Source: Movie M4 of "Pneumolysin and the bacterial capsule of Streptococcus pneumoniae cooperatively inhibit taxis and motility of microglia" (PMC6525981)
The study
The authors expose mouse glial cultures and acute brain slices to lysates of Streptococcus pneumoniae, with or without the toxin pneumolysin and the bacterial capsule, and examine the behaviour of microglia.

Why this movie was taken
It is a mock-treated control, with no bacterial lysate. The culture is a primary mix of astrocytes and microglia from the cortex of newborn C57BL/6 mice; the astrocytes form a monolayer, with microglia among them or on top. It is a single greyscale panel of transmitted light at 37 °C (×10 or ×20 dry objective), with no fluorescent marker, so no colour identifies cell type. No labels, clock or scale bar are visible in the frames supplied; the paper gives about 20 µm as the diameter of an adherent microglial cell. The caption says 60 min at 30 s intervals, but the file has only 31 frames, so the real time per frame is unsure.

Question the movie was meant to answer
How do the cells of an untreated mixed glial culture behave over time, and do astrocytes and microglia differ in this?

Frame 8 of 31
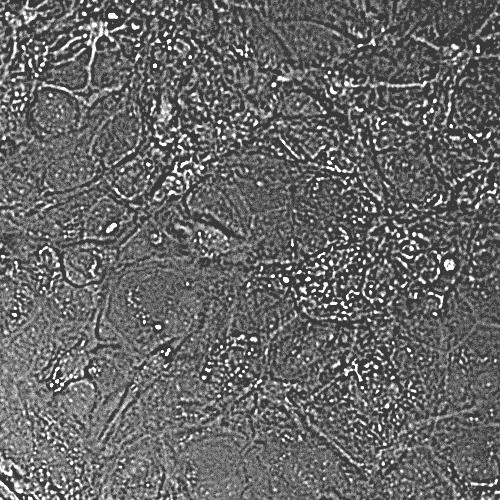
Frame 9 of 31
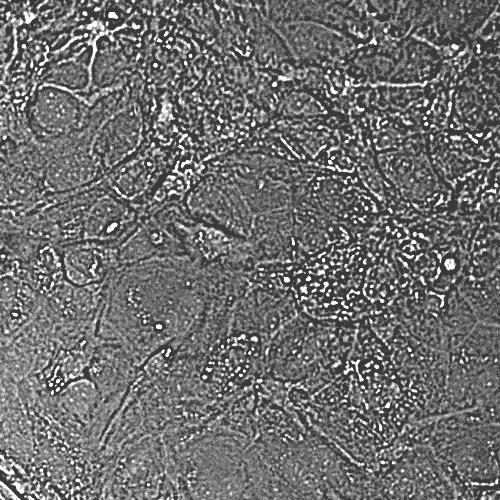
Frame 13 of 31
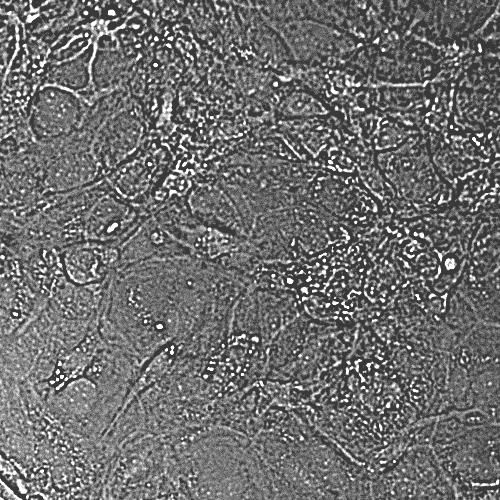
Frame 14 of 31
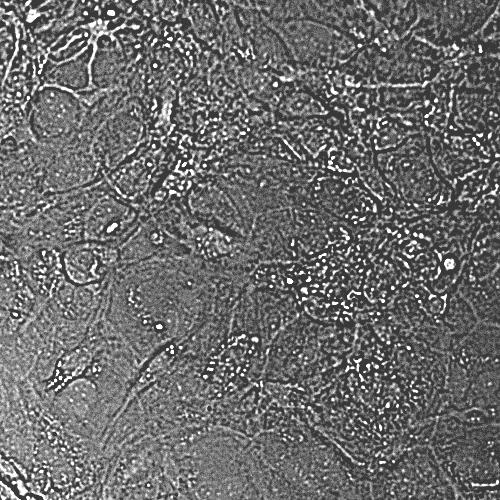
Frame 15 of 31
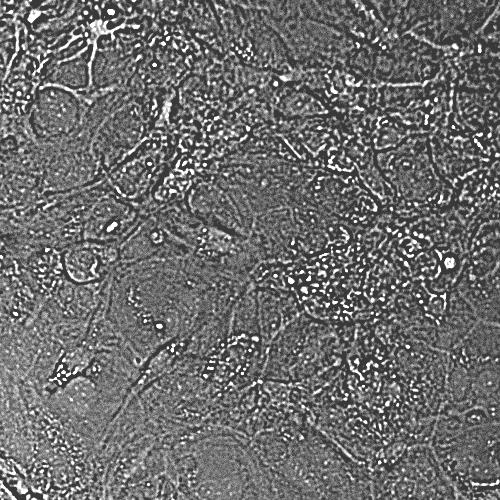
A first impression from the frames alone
A three-armed line assembles gradually over the supposedly static broad cell and then holds its vertex. Seen: the arm toward the crowded granular cell is faint by about frames 8-9. The short arm toward the compact cell is clear by about frames 13-16. The arm along the striations becomes clear by about frames 20-22, and the three then meet at one stable point to the end. Known: stress fibres can join at branched nodes, and three flat cells meet at tricellular junctions. Inference: the staggered appearance of the arms hints at an actin node or junction forming under tension, or thin overlapping cell margins meeting, so the astrocyte layer may remodel slowly rather than only shuffle organelles. The region lacks Iba1 in the companion stain, which argues against a microglial process. Slow focal drift is the main rival.

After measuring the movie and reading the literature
A faint Y-shaped line sharpens and slides slightly
In an untreated layer of brain support cells, a faint Y-shaped line is mostly visible from the first frames; only the base of one arm clearly emerges while the junction slides by about two micrometres, and why it does so cannot be told from this movie.

No focal stack or actin or junction label exists for this movie, so the nature of the line and the cause of its change are untested. All claims concern one fork in one recording.

A smooth, Iba1-negative area beside a compact microglial cell carries a three-armed line. The first reader saw its arms assemble in turn. The line is real, but that history is mostly wrong. After registration and averaging, two of three arms, and part of the third, are above the 95% level of random lines already in frames 1-3: 1.05, 0.79 and, barely, 0.61 against 0.60. The striation arm, reported to clear at frames 20-22, was there from the start. The arm toward the granular cell, reported first, is the weak and late one.

Its root, some 11 px long, does emerge: 0.29 to 0.92 in averages, 0.34 to 0.95 in single frames. The fit of the whole Y doubles, 0.23 to about 0.5. The vertex shifts about 2 µm after frames 5-8 and is nearly still only in the last ten frames; the striation arm and an internal dot shift too.

Several measurements go against anything special. Of 400 overlapping comparison segments that are equally strong late, 8.2% likewise rise from null level, and 9.4% of early-strong segments fade. Appearing and vanishing lines are ordinary here, and this one was chosen by eye. Nearby lines gain contrast with it, the curved left edge doubling. Of two other forks, one keeps a constant overall fit (0.32-0.36) though its arms vary, and drifts about 2.7 px; the other is not a clean fork, its lower arm switching between lines.

Focus remains the strongest rival. A uniform or tilted drift is unlikely: a far line loses contrast, the field's contrast map is nearly flat, and the stable fork holds its total. A local height change would still do. I lean slightly to thin cell margins that were present throughout and shifted (about 45%), ahead of local height or focus (about 35%) and an actin node (about 15%). The Iba1 overlay argues against a microglial process. Nothing shows that the microglial neighbour drives the shift.

The paper calls these astrocytes 'relatively stationary' and shows no astrocyte borders or fibres in Figs 2, 3, 4, 6, 7 or S1. Sliding junctions are known in endothelium. None of three other movies is a fair replicate. Interest is low.

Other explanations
1. Local focus, height or thickness change reveals an unchanged line (about 35%). FOR: nearby lines gain too (curved left edge 1.01 to 1.98, striation 0.49 to 0.73, lower line 1.11 to 1.30; trend correlation with E 0.61-0.76); arms of the stable fork vary by up to about 70% in either direction. AGAINST a uniform or tilted drift: far-right line falls 2.08 to 1.71; stable fork's total is flat (0.33 to 0.35); detrended correlations with control lines -0.48 to 0.46; local-contrast map has almost no slope (0.004 and -0.005 log2 per 50 px tile); sharpness changes little. A purely local height change is not excluded.
2. Actin or stress-fibre node within one cell (about 15%). FOR: NW arm parallels and slides with striations. AGAINST: nothing decisive; no actin label.
3. Noise or compression (<3%) for the whole fork: checks. Selection by eye does inflate the E-root change.
4. Microglial process (<5%): no Iba1 at the vertex by eye, but staining came after imaging.

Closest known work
Nearest opened: PMC4947187 (passages): in endothelial cells, focal adherens junctions under unbalanced actomyosin pull move. Same: a junction that slides. Differs: endothelium, labelled proteins; here borders are not even proven. Left as new: at most one unlabelled ~2 µm shift in a mixed glial culture.
PMC8265563 (review, passages): junctions and actin in collective migration, mostly epithelia; cites Peglion 2014 on junction treadmilling, not read (astrocytes, from memory).
PMC3347610 (passages): living chick astrocytes, parallel actin fibrils and a microtubule network; no fork, no time course.
PMC4768090 (search opening only): label-free time-lapse of microglia with neurons and astrocytes.
PMC7404176 (search opening only): tricellular junctions in epithelia.

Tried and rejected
Assembly of all three arms: rejected. Frame jitter: registered. Uniform or tilted focus drift as sole cause: not supported. Brightness of frame 28 (mean 125): the trend precedes it. Late-frame template bias: replaced by template-free fit. M5 as replicate: same recording. Third fork as a second stable example: rejected. Microglial driver: no evidence, dropped. E-root change as exceptional: rejected, about 8% of comparable segments do it.

